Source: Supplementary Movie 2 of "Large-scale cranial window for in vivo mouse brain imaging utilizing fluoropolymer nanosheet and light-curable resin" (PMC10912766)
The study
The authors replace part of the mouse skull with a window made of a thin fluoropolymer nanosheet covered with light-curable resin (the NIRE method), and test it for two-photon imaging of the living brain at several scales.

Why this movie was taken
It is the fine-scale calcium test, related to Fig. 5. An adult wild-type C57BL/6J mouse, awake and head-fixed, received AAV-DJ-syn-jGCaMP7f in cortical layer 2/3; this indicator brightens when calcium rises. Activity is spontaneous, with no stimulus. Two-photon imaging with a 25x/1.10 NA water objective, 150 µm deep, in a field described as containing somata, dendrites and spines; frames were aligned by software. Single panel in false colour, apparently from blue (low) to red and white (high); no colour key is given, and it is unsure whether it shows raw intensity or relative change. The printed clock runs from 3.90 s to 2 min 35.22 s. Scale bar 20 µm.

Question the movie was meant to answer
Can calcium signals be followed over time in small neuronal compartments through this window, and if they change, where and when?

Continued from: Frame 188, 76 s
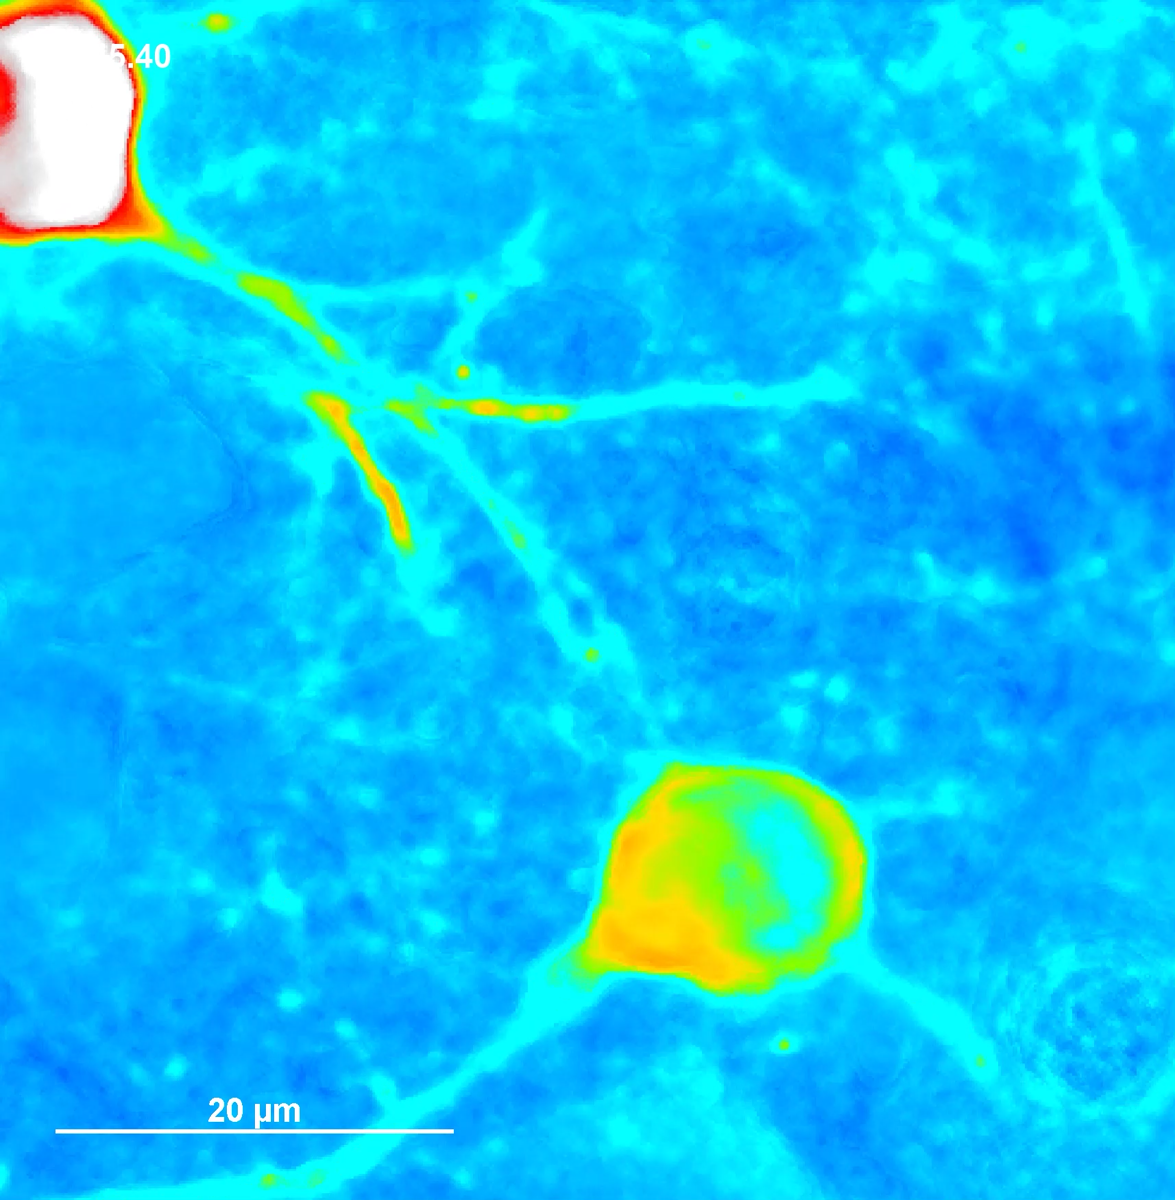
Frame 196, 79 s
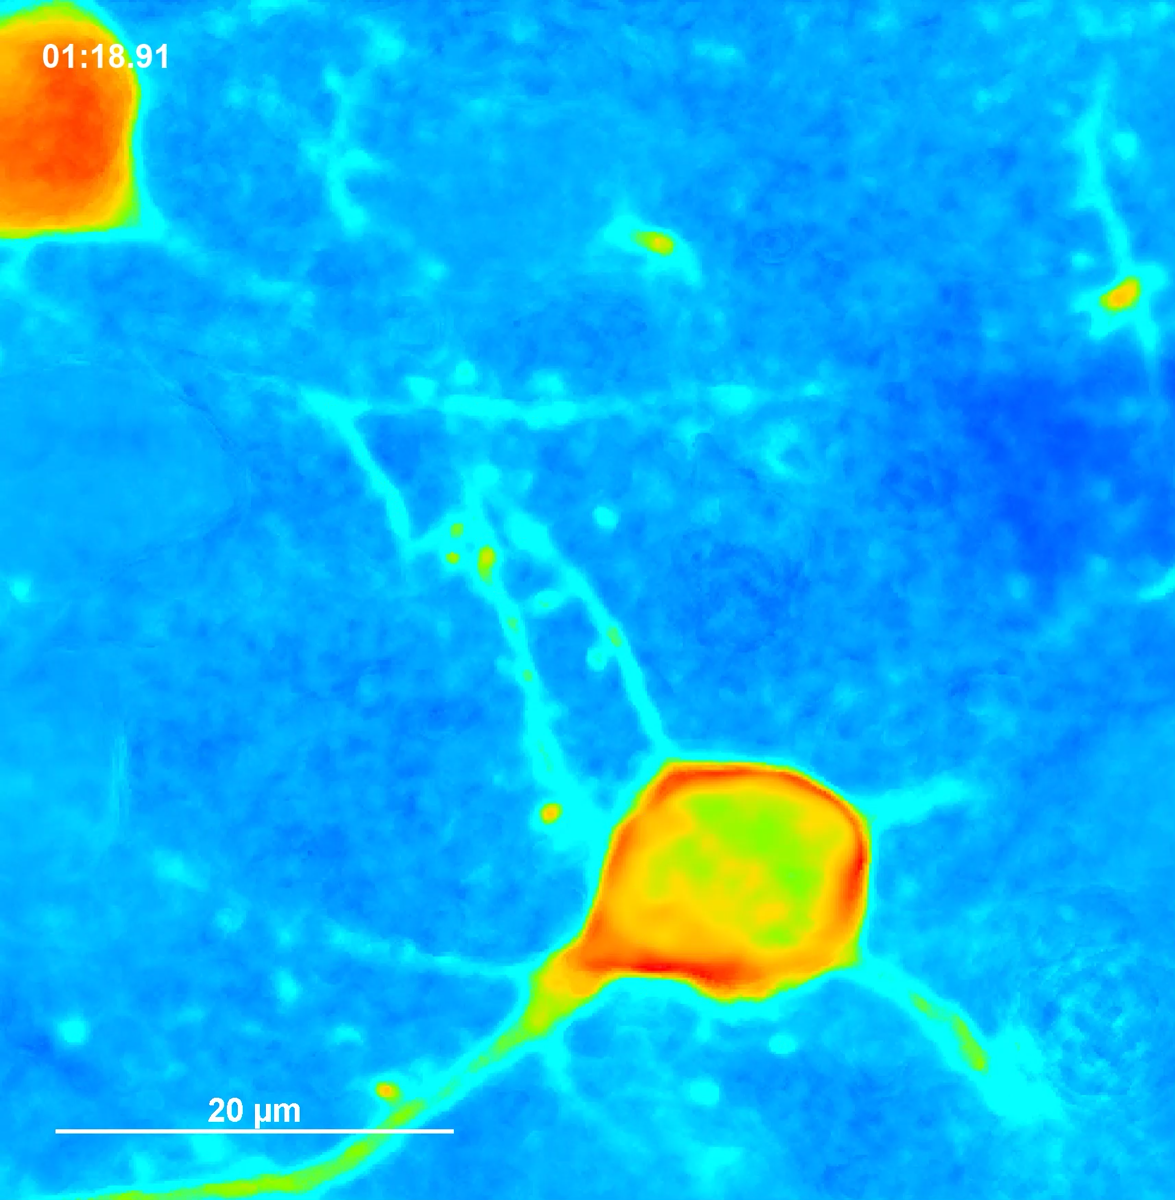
The second neuron has fired again while the first keeps recovering. The second cell's calcium kept falling until about 78.1 s; by the next view, 0.8 s later, its cytoplasmic rim is brighter than at 76 s and most of its processes shine, including two spiny dendrites above. New spikes back-propagating into the whole arbor explain this best. One spine head on the lower dendrite is now brighter than its shaft, possibly because synaptic input coincided with the spikes.

The first soma no longer saturates the display and its dendrite is nearly dark, so the cells' firing has diverged and any shared drive is not locking them together. The second cell's upper dendrites run close to where the far end of the first neuron's dendrite lay, so the two arbors overlap there in this plane.

The 8 µm segment and its straight partner held their signal until about 77.5 s and then dimmed together, again as branches of one third neurite.

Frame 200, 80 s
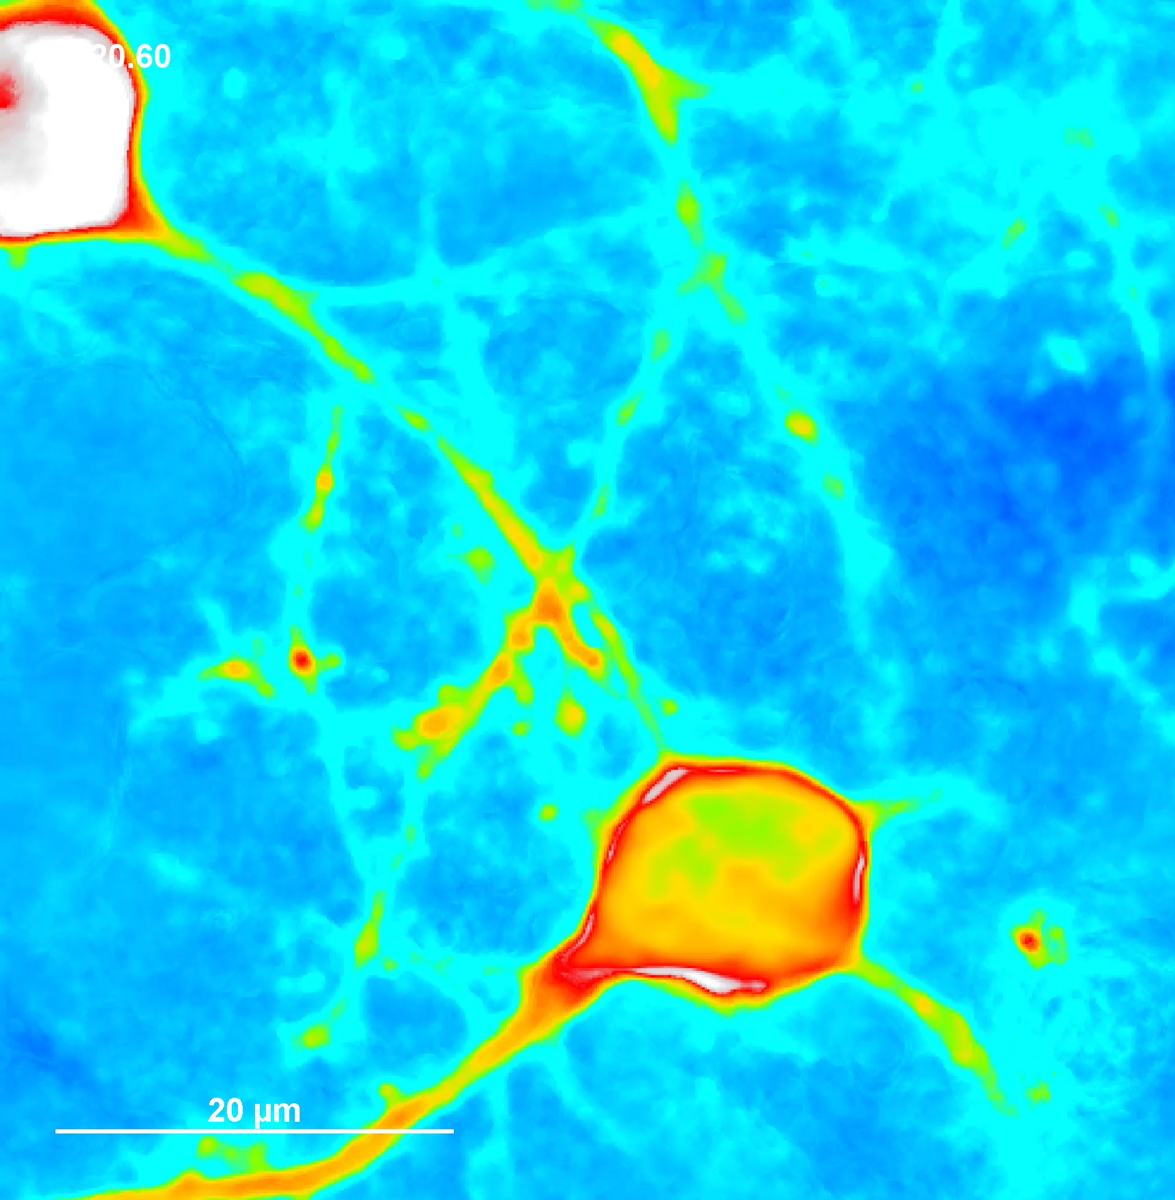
The first neuron has fired again, while the second stays highly active. The second cell's rim, lower dendrite and upper spiny dendrite brighten further until about 79.7–80.2 s, fitting continued spikes plus indicator lag. The interior of its soma stops rising at 79.3 s in a fixed pattern, as if the measurement had reached a ceiling there, so its level no longer tracks calcium. The first soma was still dimming at 79.7 s; by 80.2 s it had turned upward, and 0.4 s later it saturated the display, with its dendrite bright for about 26 µm. This fits a burst back-propagating into the arbor, although soma and dendrite rise too closely together to show direction. The cells are thus active together but start at different times, so loosely shared drive remains possible.

The branched dendrite active at 33 s, with no soma in view, lights up again in the last step, over the same trunk and branches. Its left daughter branch crosses the end of the first neuron's dendrite, so much of the fork seen there is a crossing of two cells. Neuropil signal rises too, suggesting wider local activity. These repeated shapes in the same places argue against a large focus shift. The left neighbour stays quiet.

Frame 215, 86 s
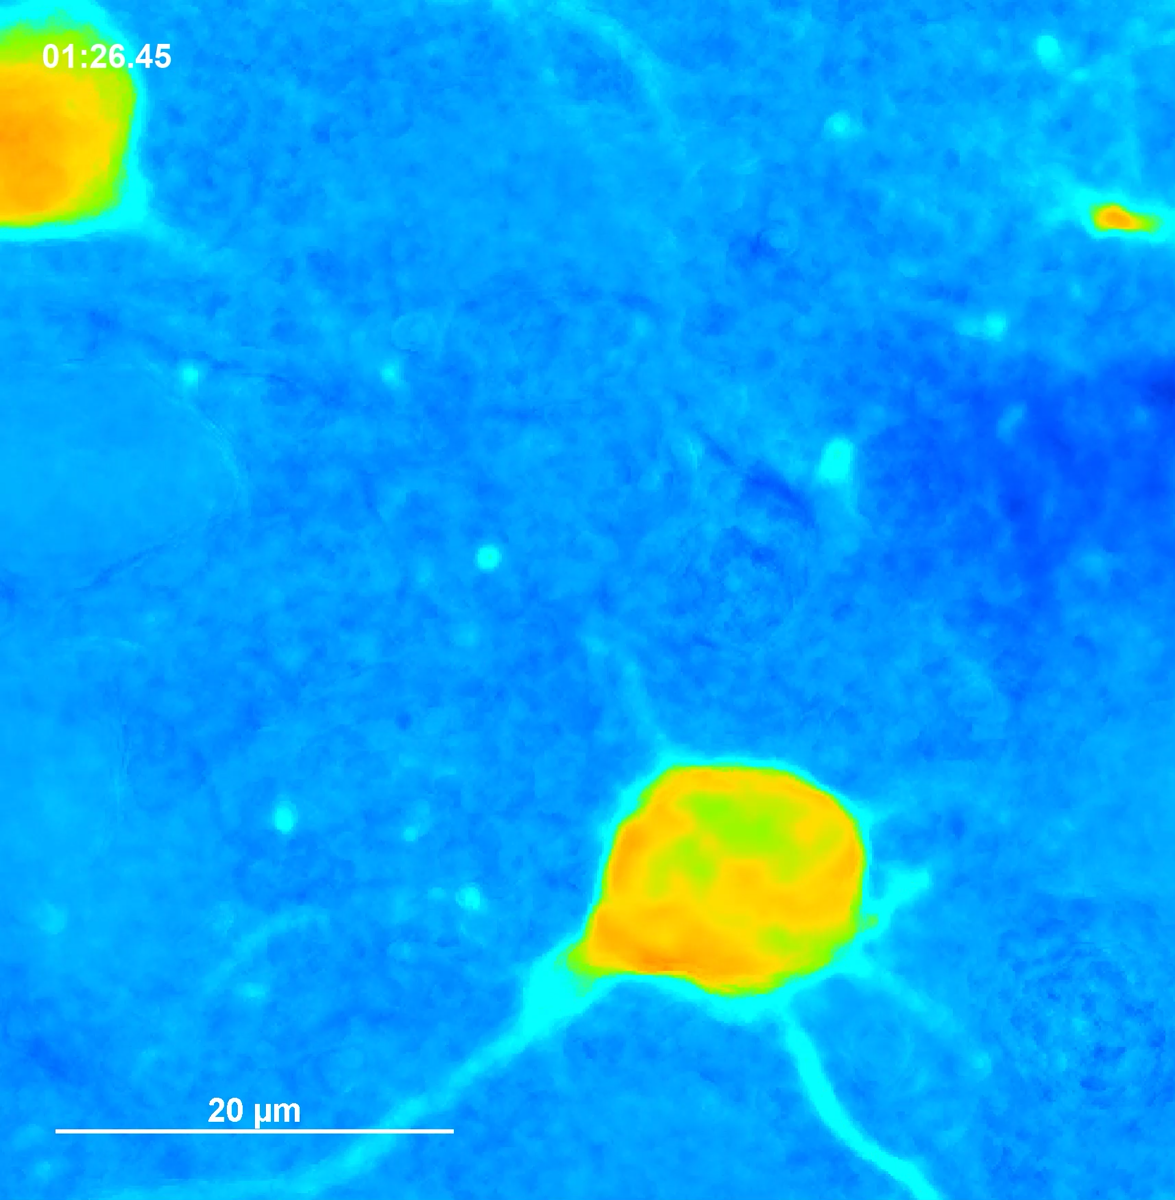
Firing has slowed or stopped in both neurons, and calcium is being cleared throughout the field. The first neuron's dendrite loses most of its signal within 1.2 s, while its soma falls slowly, leaving saturation soon after 83 s and still moderately bright at 86 s. Neuropil dims with the dendrites. The soma-less branched dendrite peaks about 0.8 s after the first neuron's dendrite, its trunk brightest near 81.4 s, then also recovers, so the two started together but ran different courses.

In the second neuron the cytoplasmic rim and lower dendrite decline. The inner soma, including the nuclear region, keeps exactly the same pattern it reached at 79.3 s until about 84–85 s, so it sits at a measurement ceiling and cannot show how the nucleus handles calcium here.

A separate segment about 3 µm long is bright at 86 s, possibly a local event or an active axon crossing the plane. A process newly visible below the second soma follows the same course as the thick branch seen at 4 s, so it is probably that neurite, or a dendrite of the second cell, moderately active; a small focus shift remains possible. The left neighbour stays quiet.

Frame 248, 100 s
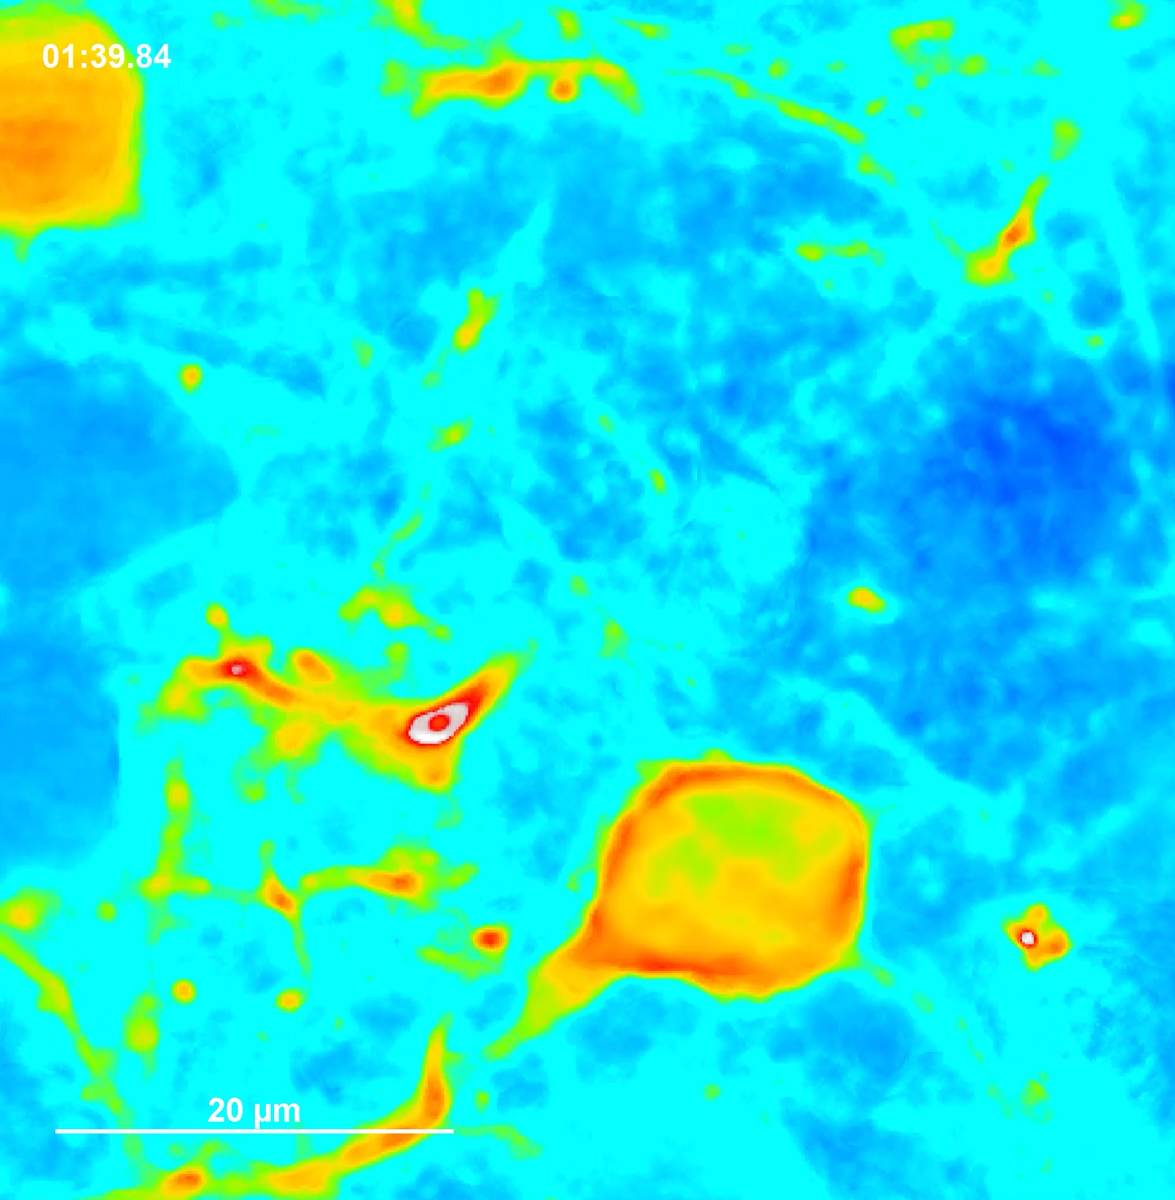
Activity has changed from single neurons' bursts to calcium raised across much of the local network. The first neuron fired twice on the way: at 88.8 s its soma nearly saturated and its dendrite shone for about 30 µm with the daughter branch, and at 93.6 s a stronger burst saturated the soma and lit the same arbor, joined by the soma-less branched dendrite. The second soma was still fading through both, so its firing is independent of the first.

As the second cell recovered, its cytoplasm reached near-resting level by about 93 s while its nuclear region stayed brighter until it fired again. With the earlier rise, in which the rim led and the nucleus followed, this fits calcium entering and leaving the nucleus later than the cytoplasm. The second cell then fired afresh, its signal turning up at 97.9 s and jumping at about 99 s in soma and proximal dendrite.

Neuropil is clearly brighter from about 97 s, and a spiny, branched dendrite stretch of about 17 µm reaches saturation. Widespread input, perhaps with arousal or movement, is plausible. By 100 s the first soma has fallen and its dendrite no longer stands out. The two left neighbours remain dark, so any input reaching them has not evoked visible firing.

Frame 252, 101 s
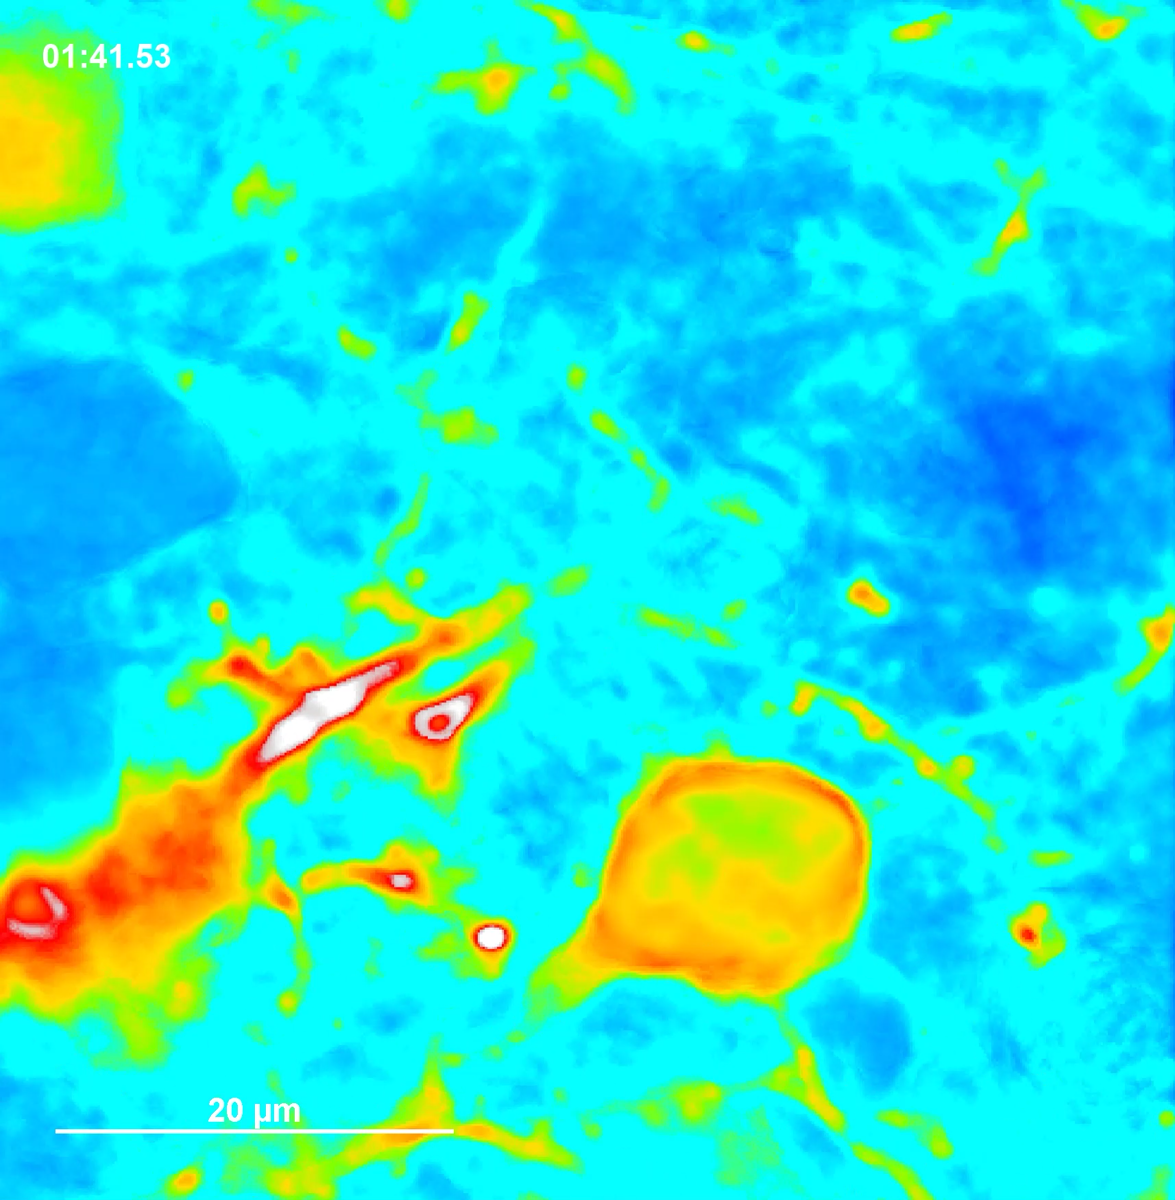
A third cell has switched on, next to the two quiet left neighbours, which stay dark. Its thick process was already bright about 0.5 s after the last view and saturated 0.4 s later along several micrometres. The adjoining body, about 12 µm long, was only moderately bright at first and is still climbing at 101.5 s. Repeated spikes back-propagating into a dendrite fit best: calcium rises fastest where membrane is large relative to volume, while a bulky soma accumulates it over successive spikes. A dendritic spike that came first is also possible. The body's ragged outline and lack of a clear nucleus suggest the plane grazes the soma; an astrocyte could look similar, though the synapsin promoter makes a neuron likelier.

The crossing spiny dendrite hardly changes, so it probably belongs to another cell. The first soma keeps clearing calcium and the second falls only slightly, so recruitment is staggered. Their stable outlines argue against focus shift for this onset, but some thin processes lower down may have swapped planes.

